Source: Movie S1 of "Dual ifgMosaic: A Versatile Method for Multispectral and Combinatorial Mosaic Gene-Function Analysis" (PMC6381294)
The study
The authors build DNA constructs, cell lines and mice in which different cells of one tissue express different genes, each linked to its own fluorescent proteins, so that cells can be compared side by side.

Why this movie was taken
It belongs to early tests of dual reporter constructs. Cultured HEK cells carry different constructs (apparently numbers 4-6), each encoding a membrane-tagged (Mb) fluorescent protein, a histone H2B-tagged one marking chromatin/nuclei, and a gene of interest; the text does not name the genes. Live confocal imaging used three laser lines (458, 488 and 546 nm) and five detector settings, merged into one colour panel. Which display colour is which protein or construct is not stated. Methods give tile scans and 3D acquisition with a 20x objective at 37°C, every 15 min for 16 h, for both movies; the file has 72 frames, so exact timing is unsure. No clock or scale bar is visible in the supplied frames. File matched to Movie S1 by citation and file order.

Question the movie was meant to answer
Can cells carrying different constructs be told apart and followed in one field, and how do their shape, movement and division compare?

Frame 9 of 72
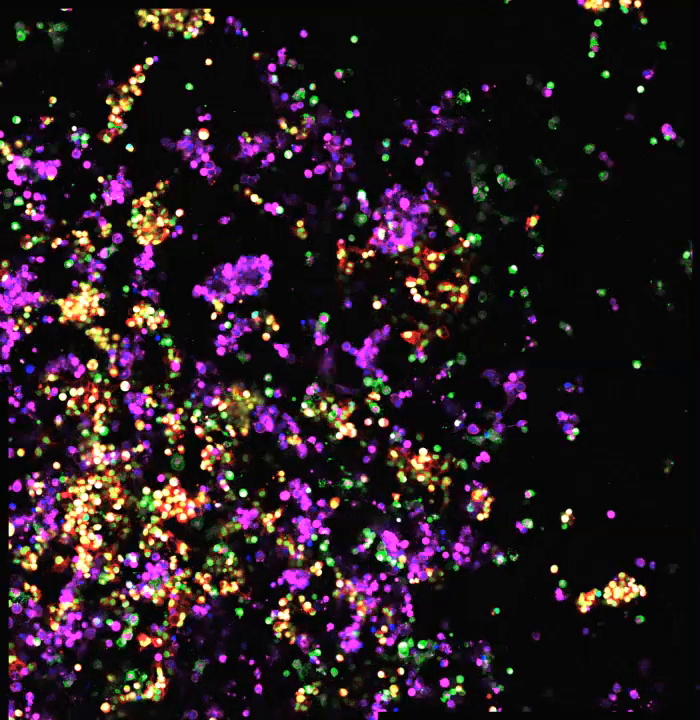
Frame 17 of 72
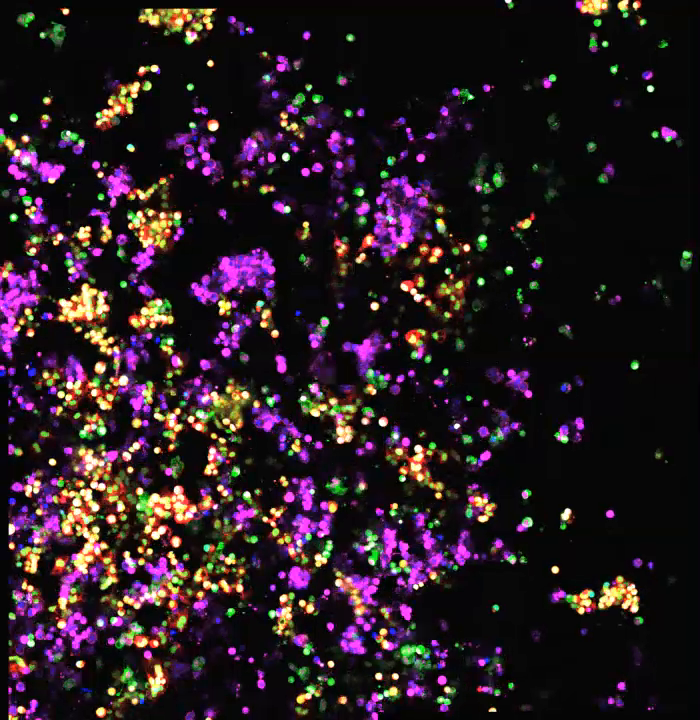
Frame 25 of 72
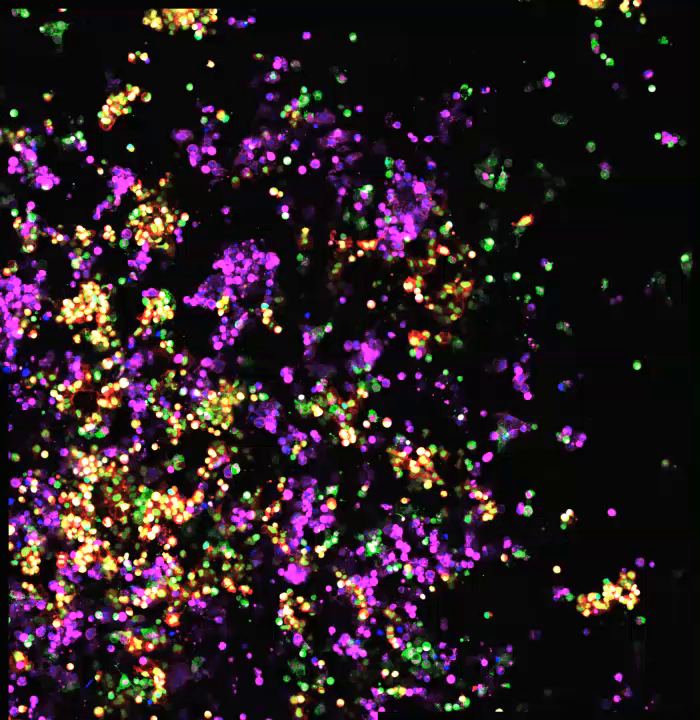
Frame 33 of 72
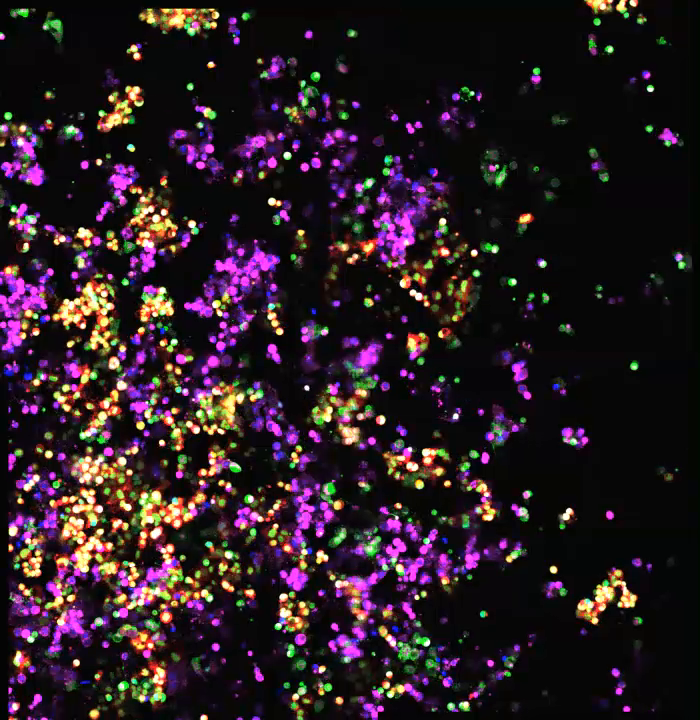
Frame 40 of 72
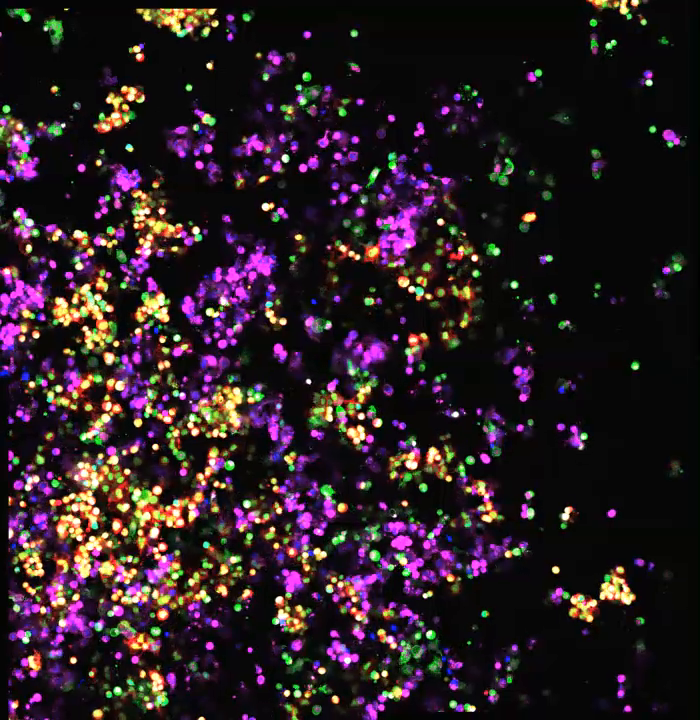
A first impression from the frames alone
One HEK island breaks and heals twice near the same site, then holds as a single-file bridge. Seen: the island parts, rejoins, bends into an arch, parts again near the same place, rejoins, and then keeps a straight single-file link to the end, even as the link later bends and shortens. Known: cadherin contacts can strengthen when loaded. Inference: the junction may fail at first and mature after repeated loading, so the third link survives. The chain is isolated, so crowding does not explain it. Alternatives are chance cell crawling, or a different cell taking over the bridge each time.

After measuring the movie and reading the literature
Cell island parts and rejoins at its waist
In one movie, one small island of cultured kidney cells pulls apart and rejoins three times at a narrow waist, with some of the same and some different cells making contact, and nothing measured shows that a junction became stronger.

What would decide the reader's idea, junction strength and z-continuity of one cell pair, cannot be measured in this flattened, saturated movie. What follows concerns one island.

Its waist does open and close, three times rather than two: frames 7-13, 17-18 and 36-44, closing at frames 14, 19 and 45. The red bottleneck between lobes falls to 30, 62 and 44, against a background of 6. The last link then stays connected to frame 71, never below 88, so the reader is right that it is more lasting. It is not simply stable: it thins at its right end in frames 52-55 and at its left end around frame 63.

Strengthening by repeated loading needs the same contact to be loaded again and again. The evidence is mixed. After the first parting the partners change: a cyan-nucleus cell faces the gap, but dim red and green cells lower down restore contact. After the second, probably the same dim cells meet again. After the third, the left partner is probably the same cell, and the right partner emerges from the same corner, as that cell, a neighbour or a daughter. A clear change is therefore seen in 1 of 3 parting-closure pairs. The first contact and the last link differ, but one earlier separation of the final pair is not excluded. This corrected my first reading, which claimed a change every time.

Some partings may be incomplete. Bright beads are mainly nuclei, since the yellow cells most likely carry membrane Tomato and nuclear GFP, and dim membrane is easily lost. A truly broken tip elsewhere falls to 8; this island never falls below 30. Blur of two edges accounts for frames 8-10, but frames 11-13 and most of 37-44 are brighter than blur predicts.

In the one comparison island, a single-file tip breaks off around frames 14-19 and has not rejoined by frame 71. Splits and merges are also common in the field, by a crude count.

Figure S1 shows this experiment only as constructs and a still; Figure 1 and the supplement do not show it. The nearest paper opened describes cells detaching from A431 clusters; only the sequence in this island is left as new.

My conclusion is ordinary rearrangement at a narrow waist, about 0.75. Crawling as its cause is inferred. Raw z-stacks following one cell pair through partings and closures, with a junction reporter, would change it.

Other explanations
1. A junction strengthened by repeated loading (the reader's idea), about 0.08. For: probable re-contact by the same cells in 2 of 3 pairs, and a lasting third link. Against: the first contact involves other cells, so at most one earlier separation of that last pair is seen; the weakest point of the final link moves; no force or adhesion readout. The needed test (pair tracking in z with a junction reporter) cannot be run.
2. No complete break: dim or out-of-focus cell material, or an unlabelled cell, spans the gap. About 0.4 for at least part of the partings, overlapping the main account. For: dim red material in frames 11-13 and 36-38; bottleneck always above background (30 against 8); frames 11-13 and most of 37-44 brighter than blur predicts. Against: frames 8-10 fit blur alone.
3. Division of the right corner cell makes the bridge, about 0.2. For: one peak in frames 39-42, two in 43-45. Against: saturation and overlap; earlier frames may already hide two nuclei; no mitotic figure resolved.
4. Stage, tile or focus jitter, below 0.05: neighbours move at most about 3 px.

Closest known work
Nearest: PMC10300198 (passages opened), time-lapse of cells detaching from A431 clusters, more with MAP4K4 overexpression. Same: contact loss in small cultured clusters. Differs: carcinoma cells, a perturbation, adhesion markers; no re-bridging in the passages read. What is left as new is only the description of one HEK island that parts and rejoins at one waist.
PMC3272547 (passages opened): neural crest cells rejoin clusters by C3a coattraction; single cells, mechanism tested.
PMC4552721 (passages opened): transient versus stable contacts by cadherin type and traction; collisions, forces measured.
PMC6481720 (passages opened): stretching doublets recruits actin and E-cadherin; relevant to the strengthening idea, untested here.
PMC13316624 (passages opened): HEK293 aggregation in suspension; cohesiveness only.
Searches found no paper on this exact sequence; they cover titles and abstracts only.

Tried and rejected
My first version said different cells make each link. Tracking frames 29-46 and 11-25 went against this: only 1 of 3 pairs shows a clear change, so the claim was narrowed. Automatic tracking of the cyan cell fails at frame 28, frame 33 and after frame 42. The split and merge census is dominated by flicker and used only qualitatively. The comparison-tip measure uses the topmost pixel, which jumps between cells, and was checked by eye. Division of the corner cell could not be settled. Movie S2 has no comparable island.

